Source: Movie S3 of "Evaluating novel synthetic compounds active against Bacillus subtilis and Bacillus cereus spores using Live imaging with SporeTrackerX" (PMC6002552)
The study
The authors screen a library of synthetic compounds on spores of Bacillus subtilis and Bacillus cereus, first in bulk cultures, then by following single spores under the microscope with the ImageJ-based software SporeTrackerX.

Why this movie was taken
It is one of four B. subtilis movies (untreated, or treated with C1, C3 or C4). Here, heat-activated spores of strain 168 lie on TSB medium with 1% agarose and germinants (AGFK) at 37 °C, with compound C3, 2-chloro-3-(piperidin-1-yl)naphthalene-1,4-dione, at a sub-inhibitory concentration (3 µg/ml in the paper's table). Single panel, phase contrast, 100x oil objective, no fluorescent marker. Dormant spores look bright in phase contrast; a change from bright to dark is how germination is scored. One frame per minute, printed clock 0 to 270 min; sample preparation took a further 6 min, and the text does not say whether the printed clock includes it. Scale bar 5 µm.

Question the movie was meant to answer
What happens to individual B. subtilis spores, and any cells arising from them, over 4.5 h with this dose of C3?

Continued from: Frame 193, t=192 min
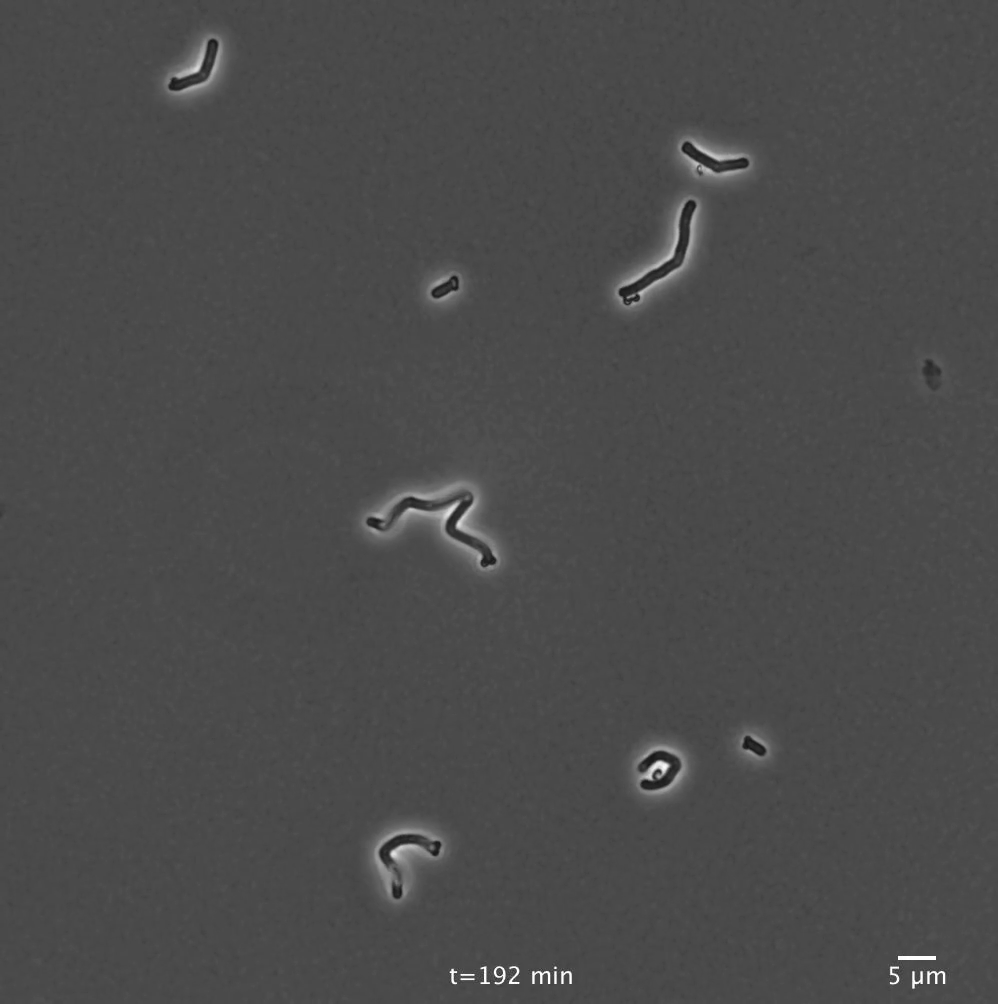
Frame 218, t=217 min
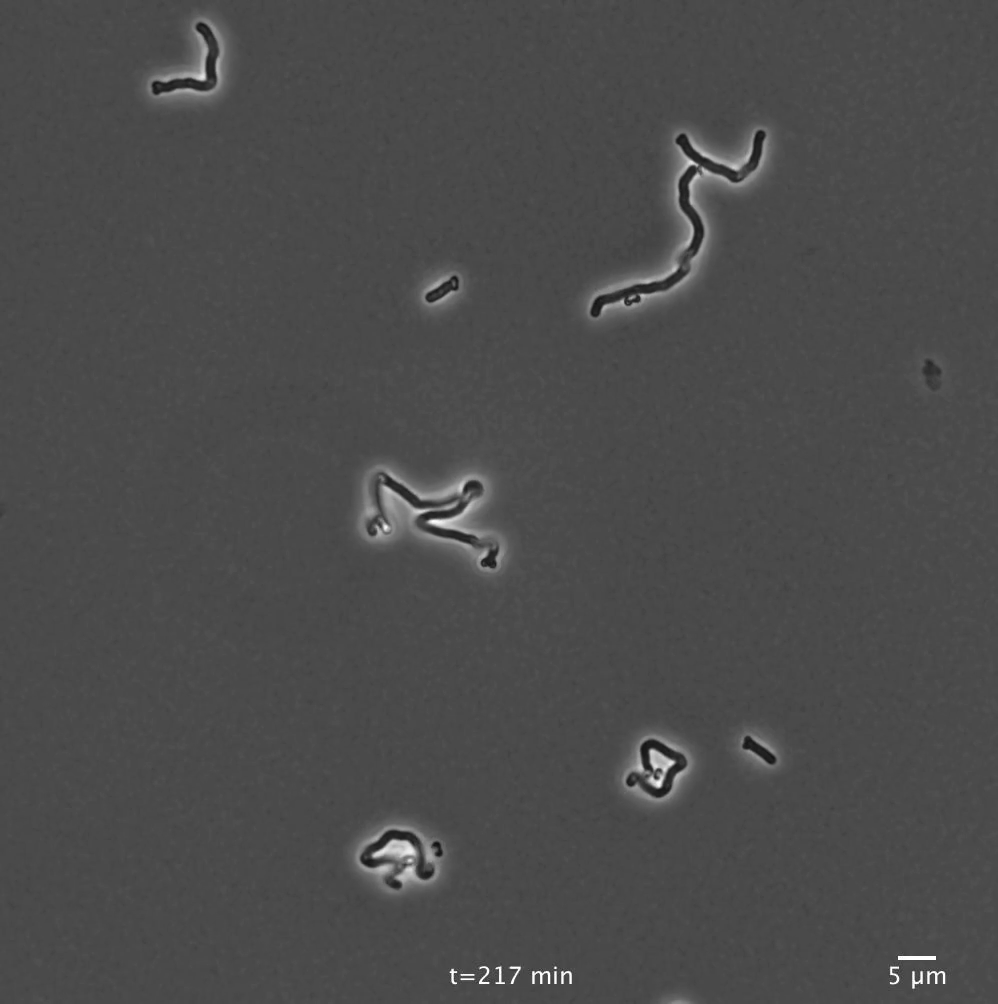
The vegetative cells keep growing at a steady pace and are now leaving their coats behind. Two of the shorter early germinators lengthen from about 9 to 16 µm and the second leader from 17 to 28 µm, doubling in roughly 31 to 34 min, so this C3 dose has not visibly stalled them. The leader's traceable length rises from 28 to about 42 µm, an underestimate where segments leave focus. Its bright spot at a sharp fold from 200 to 209 min becomes a dark rounded end by 213 min, which favours a segment tilting upright under compression and weakens the lysis reading.

The second leader's pole slides past its stationary coat, and another rod leaves its coat behind by 217 min. From about 204 min, a pale junction forms at the second leader's hinge; it may be a daughter-daughter boundary, but buckling fits too, and separation remains unproven.

Both late cells elongate only from about 3 to 4 or 4.5 µm with coats still at one pole, slower than the leader at that length, for reasons this movie cannot settle.

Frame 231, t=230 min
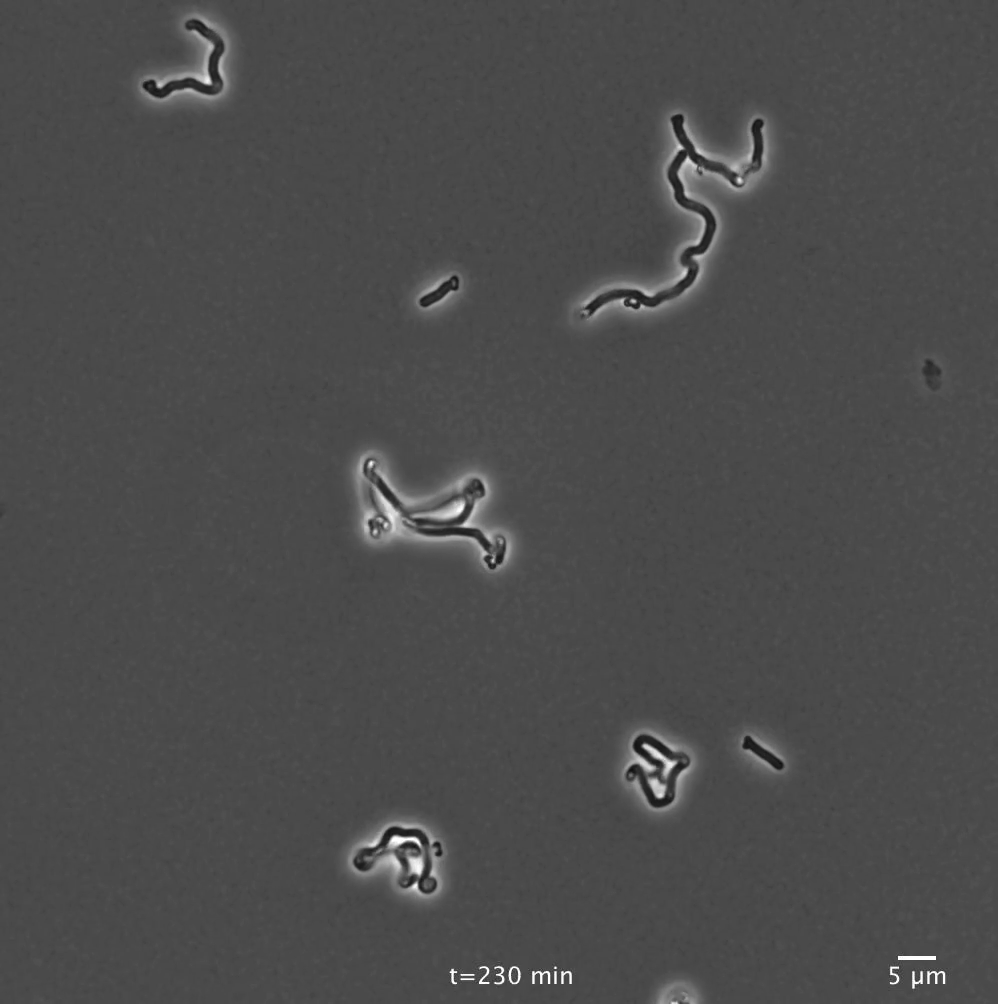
The vegetative cells keep elongating, and the extra length goes largely into folds rather than outward spread, probably because poles press on neighbours, loop back or are gripped by the agarose. The second leader grows from about 28 to 37 µm and two shorter early germinators from about 16 to 21 or 22 µm, a doubling time near 30 to 33 min, so growth with C3 has not faltered. The leader's arms close up beside each other, and its pole curls away from its coat, which begins to show as a separate body. Both coiled cells refold. A further lineage from outside the field pushes in at the edge from about 217 min.

The second leader's pale junction becomes a tight, dark-walled hook without parting, which favours a flexing hinge, perhaps at a septum between joined daughters. Another rod gains a bright spot and then a pale link at its hinge from about 224 min, and the second leader's free pole brightens from about 226 min. Tilting out of focus under compression is the likeliest cause, though local damage is not excluded.

Both late cells lengthen from just over 4 to about 5.3 and 5.9 µm. This comes close to the others' relative rate, so their earlier slowness was not lasting.

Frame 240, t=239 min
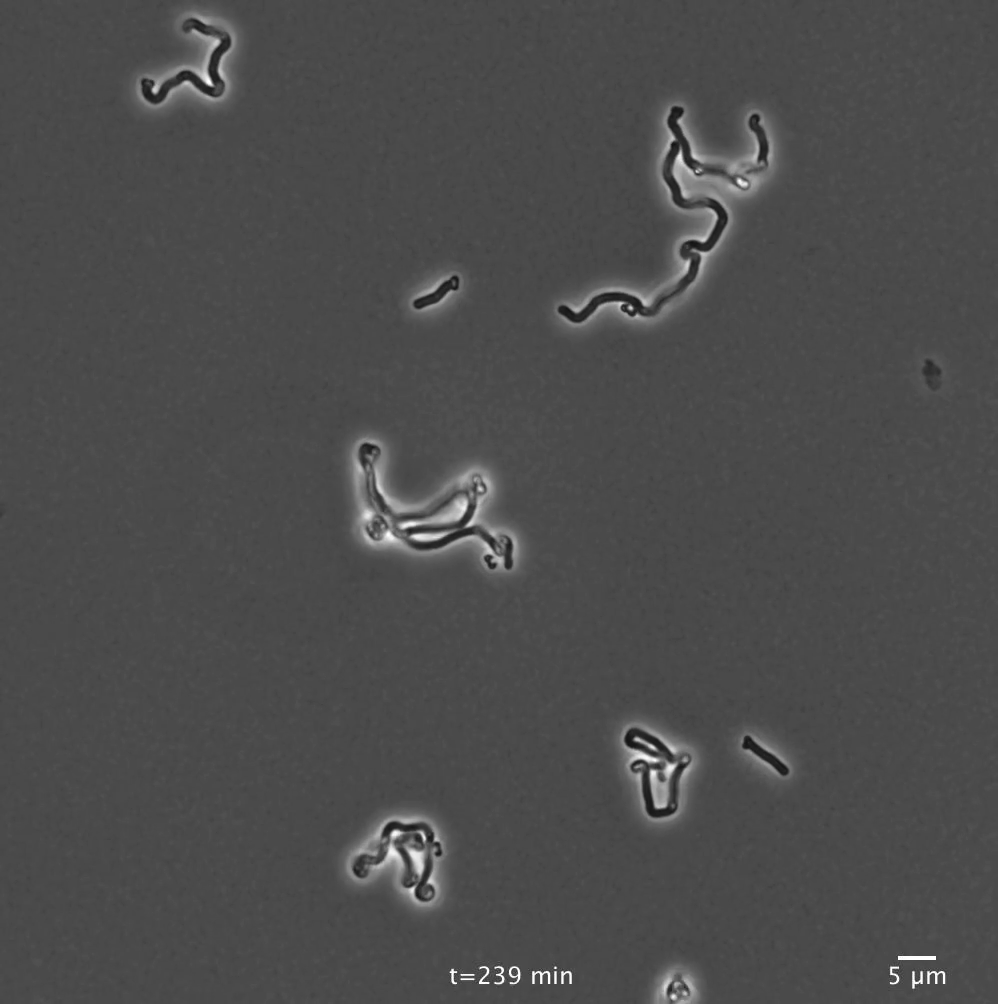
The vegetative cells go on growing exponentially with C3 present, and the second leader's pole now argues against local damage. That free pole, bright at 230 min, turns dark by about 233 to 234 min and advances roughly 3 µm, so the earlier brightness was probably a tip tilted out of focus. The second leader and one separate folded rod lengthen by about a fifth in 9 min, a doubling time near 31 to 34 min, essentially unchanged.

Compression keeps building: the second leader bends more sharply and pales between its coat and hook, while the coiled cells open and refold. The rod with the pale hinge pales along most of its middle by 239 min, while its bright spot enlarges. Buckling out of the focal plane explains this best, but localized lysis or daughter separation remains possible there.

Both late cells gain almost 1 µm, reaching about 6 to 7 µm with coats still attached, and one begins to bend. No clear separation is visible.

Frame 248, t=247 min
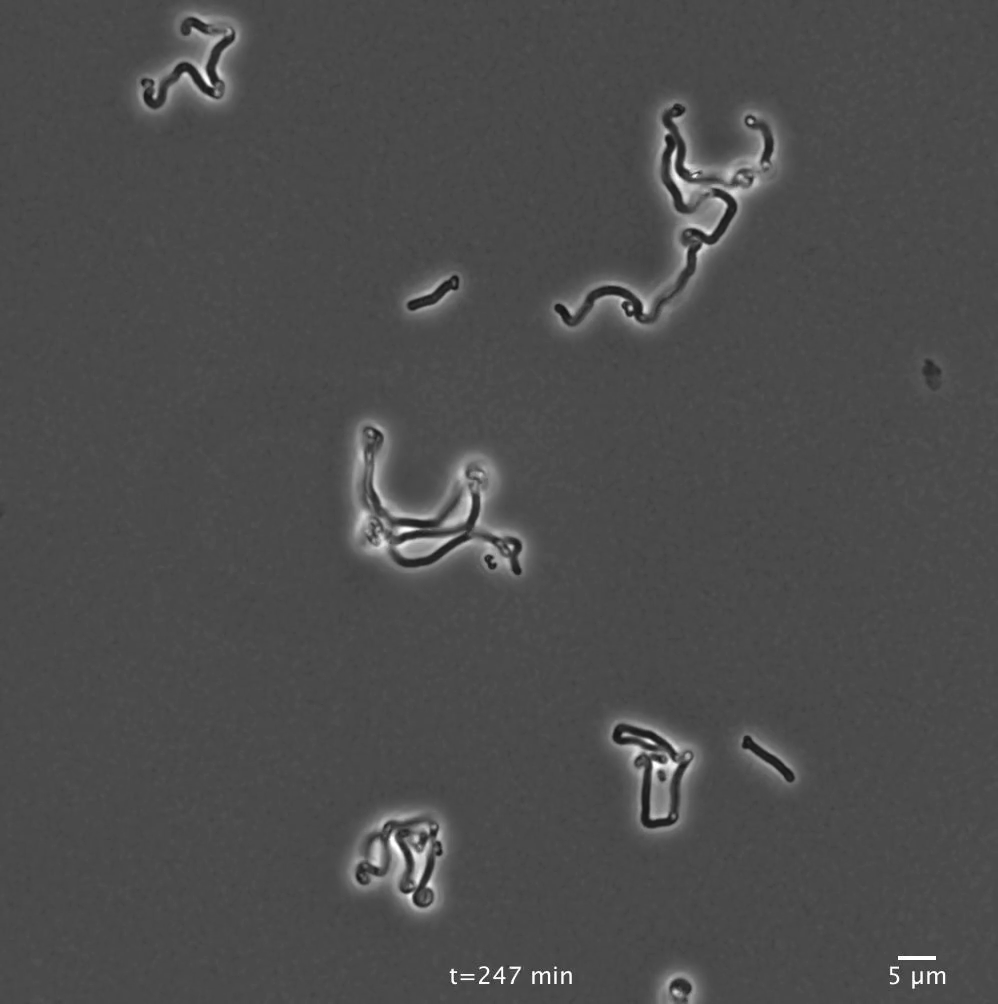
The vegetative cells keep growing with C3 present, and the rod with the pale hinge now argues against lysis. Its pale middle darkens again while the bright spot persists to about 244 min, then becomes a ring-like body by 247 min. A lysed segment should not regain phase-dark contents, so this is more likely a buckled loop turning through the focal plane. Its far arm now looks isolated beyond the ring, with a bright tip and inner end; daughters may have separated there, but an out-of-focus link would look similar.

The second leader also regains contrast between coat and hook, then pales at a new sharp bend farther along. The separate folded rod pales at one corner. One coiled cell lengthens into straight sides meeting at near-right angles, supporting flexible hinges at septa, though none is resolved.

Both late cells lengthen by about 15 to 17%, to roughly 7 to 8 µm, doubling in about 35 to 40 min. They are still growing exponentially, with no sign of delayed C3 inhibition.

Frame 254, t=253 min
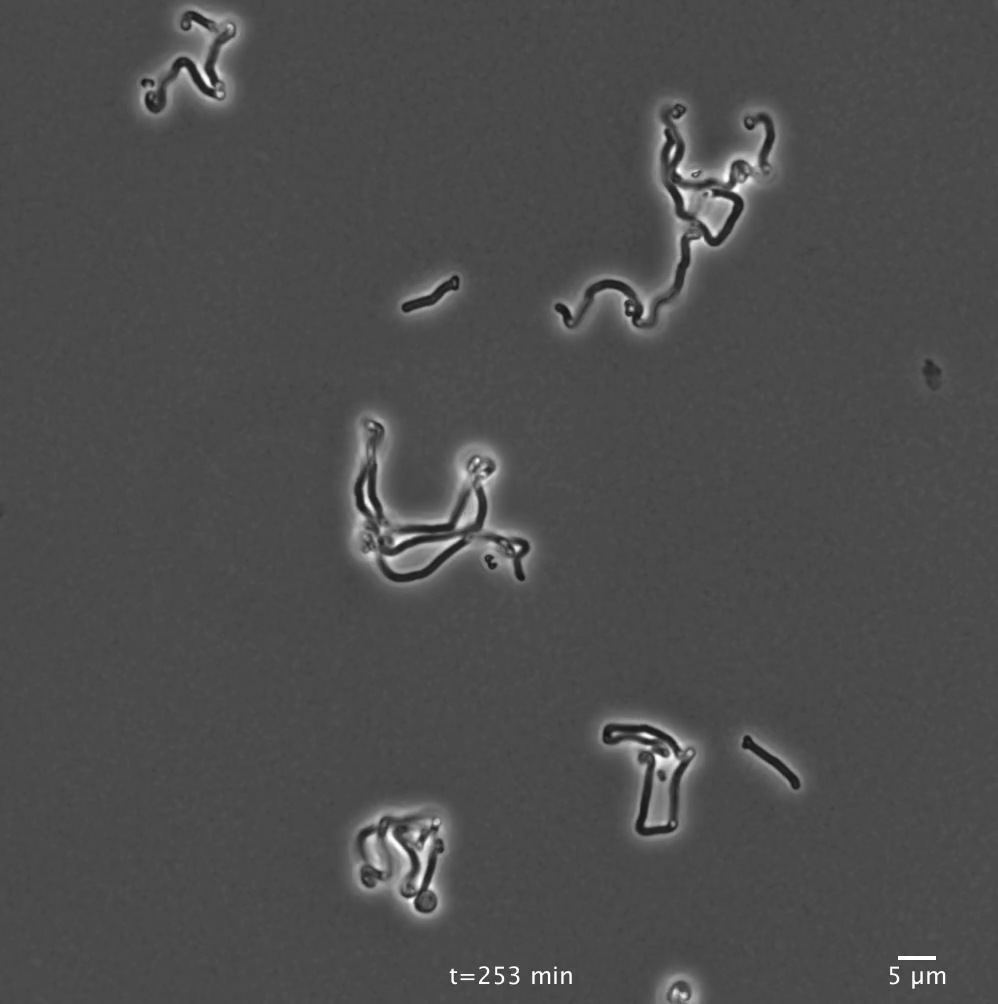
The vegetative cells keep adding wall with C3 present, and the leader's pale arm now argues against lysis. Between 250 and 253 min it regains contrast and opens into two dark strands side by side, joined near a pale tip. It was probably a hairpin tilted out of focus. The leader's lowest arm bows outward by 1 to 2 µm, as expected when its ends are held while its length grows.

The second leader's folded arm closes toward its hook and meets the neighbouring chain. On that neighbour, the ring becomes a darker hook and the far arm's bright tip darkens, consistent with refocusing. The bright gap between them remains, so separation stays unproven.

One coiled cell pushes its outer fold and right-angled corner outward. The other ends in a rounded body about 3 µm across, perhaps an upright loop, though local swelling is possible.

Both late cells lengthen by 11 to 13%, to about 8 and 9 µm, doubling in roughly 34 to 40 min, with no visible late C3 arrest.

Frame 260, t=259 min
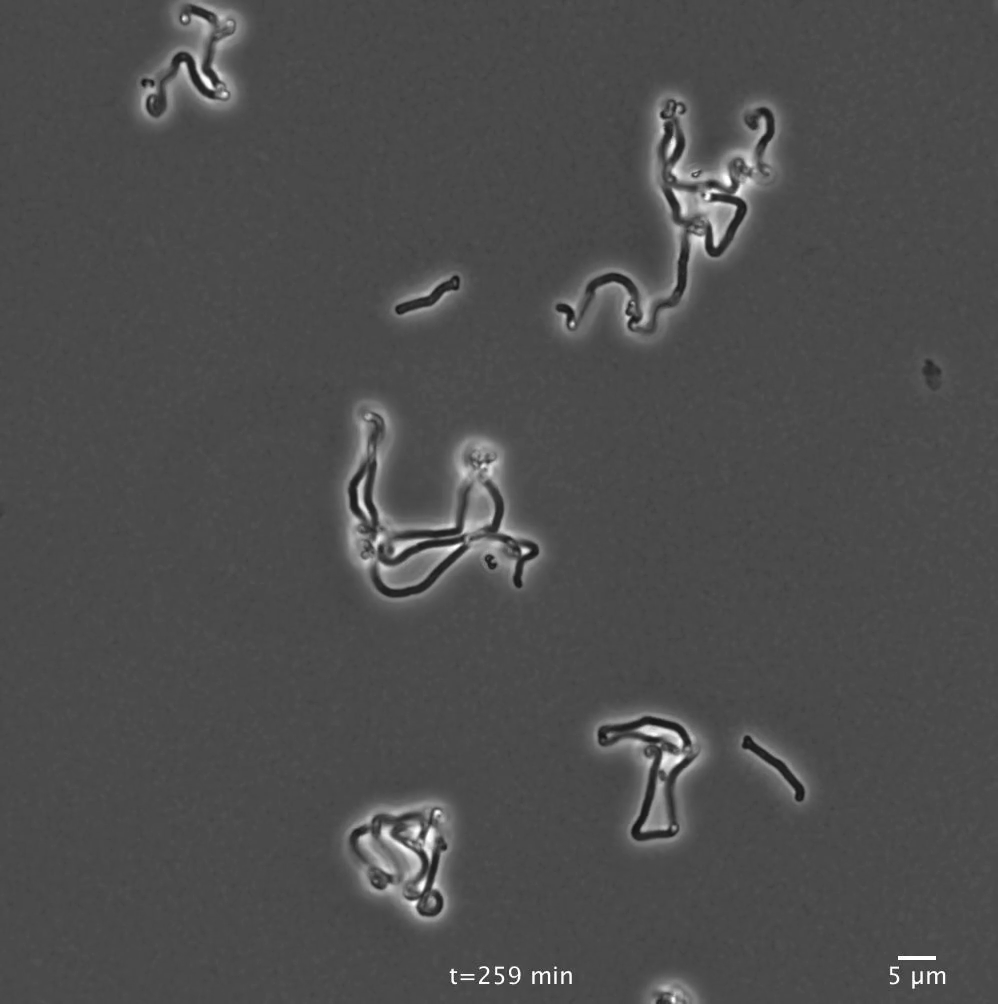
The vegetative cells keep elongating with C3 present, and the longer late cell now starts to fold as the early ones did. The late cells lengthen by roughly 10 to 15%, to about 9 and 11 µm, doubling in about 30 to 40 min. The longer one, nearly straight at 253 min, develops a gentle bend near its middle and a turn at its free pole. The shorter one began bending at only 6 to 7 µm, and the early cells first bent at roughly 6 to 11 µm. Folding therefore goes with a cell length of about two or more cell units, through a new septum acting as a hinge or through buckling, rather than with time in C3.

The leader's lowest arm bows out another 2 µm. Both of its upward folds open: the strands nearer its free pole spread slightly, while the middle fold widens as its tip blurs further, probably pushed out of focus. The right-angled coiled cell kinks inward beside its shed coat. The rounded end of the other coiled cell now shows a dark rim around a paler centre, favouring a loop over swelling. The neighbouring chain's pale gap persists, so separation remains unproven. No arrest or definite lysis is visible.

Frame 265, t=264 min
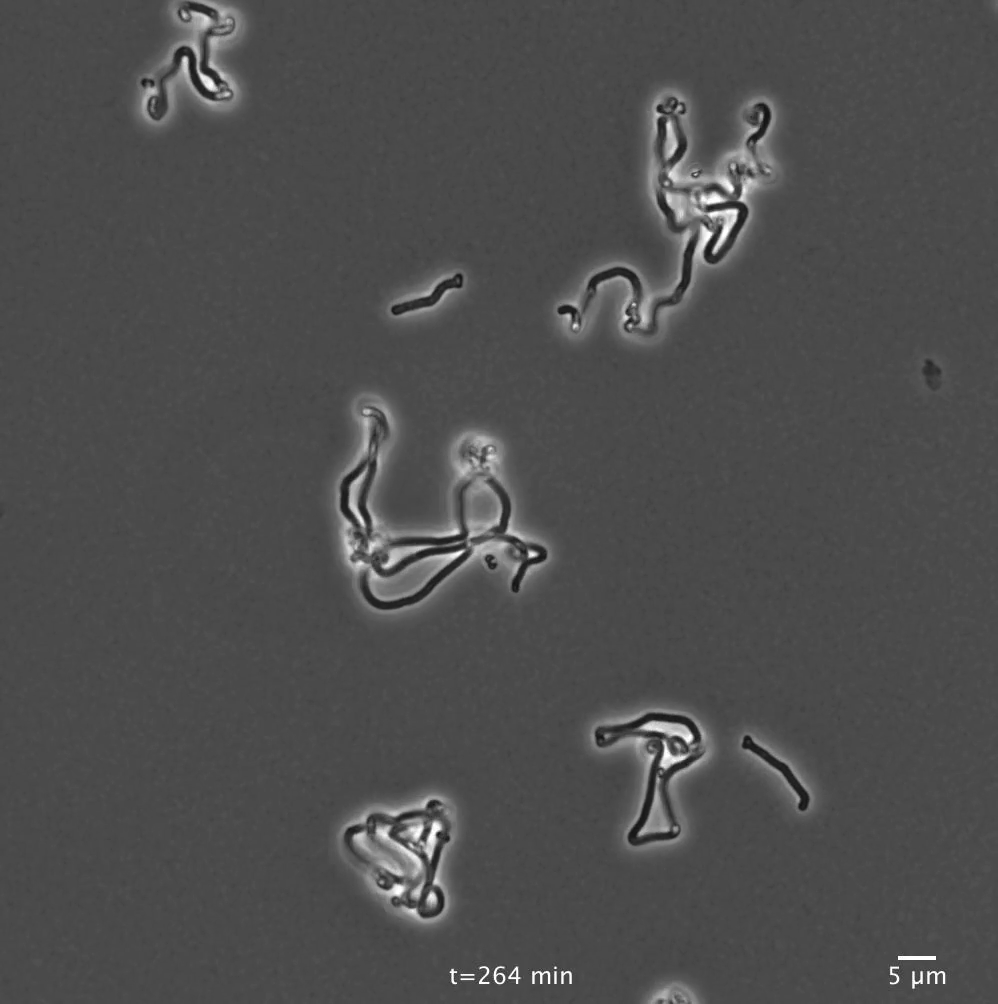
The vegetative cells keep elongating with C3 present, and the late cells hold their pace: each lengthens by about 10 to 15%, to roughly 10 and 12 µm, doubling in about 28 to 38 min. Their bends sharpen, and the turn at the longer one's free pole becomes more marked, so folding still tracks length. Septa acting as hinges could explain this, but none is resolved.

The leader's lowest arm bows out about 1.6 µm more, and its middle fold widens into an arch beneath the blurred tip, consistent with continuous growth between anchored points. The second leader's outer strands part while its angular fold narrows, so growth is taken up by rearranging folds.

The rounded end of one coiled cell becomes a longer, open ring with a clear centre, strengthening the loop reading over swelling. The other coiled cell pinches inward beside its coat and curls there. The neighbouring chain's pale gap persists, leaving separation unproven. No arrest or definite lysis appears.

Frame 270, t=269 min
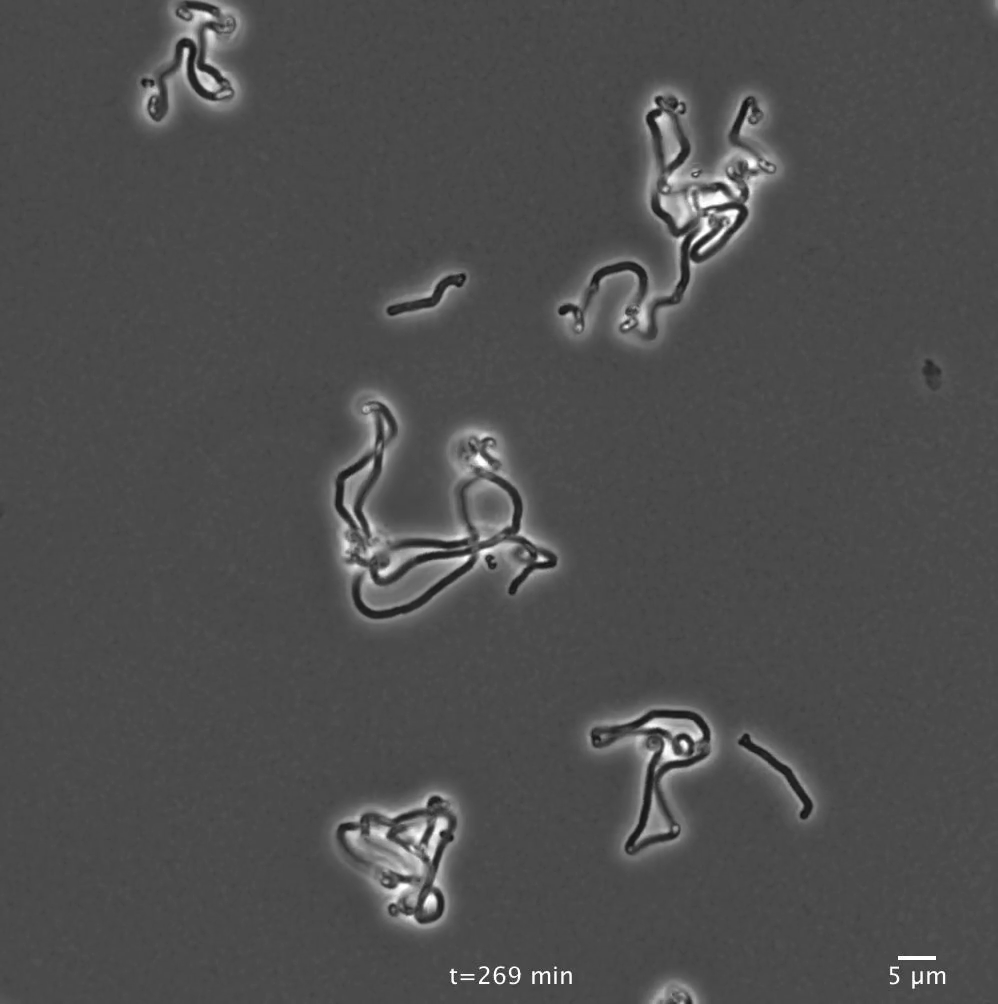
The vegetative cells are still elongating near the end of the 4.5 h, so this C3 dose has not visibly arrested any of the eight lineages. The late cells gain about 11 to 15%, reaching roughly 11.5 and 14.5 µm and doubling in about 28 to 30 min. Their bends deepen, again without a resolved septum.

The leader's arch widens by a little over 1 µm and its lowest arm bows out about 1 µm. Its blurred tip sharpens into small curls, favouring folded living strands over debris from lysis. The neighbouring chain's far arm, curved until 266 min, snaps into a straight rod between 267 and 268 min. This is far faster than growth, so stored bending was probably released as the arm slipped free or a joint gave way. One coiled cell's curl becomes a clear ring.

Overall, germination, outgrowth and growth all proceed with C3, but not at the untreated pace. In the study's untreated movie the field by now holds dense rafts of short, clearly separated rods. Here each lineage is still a few long, folded filaments, and the persistent pale gap leaves any daughter separation unproven.

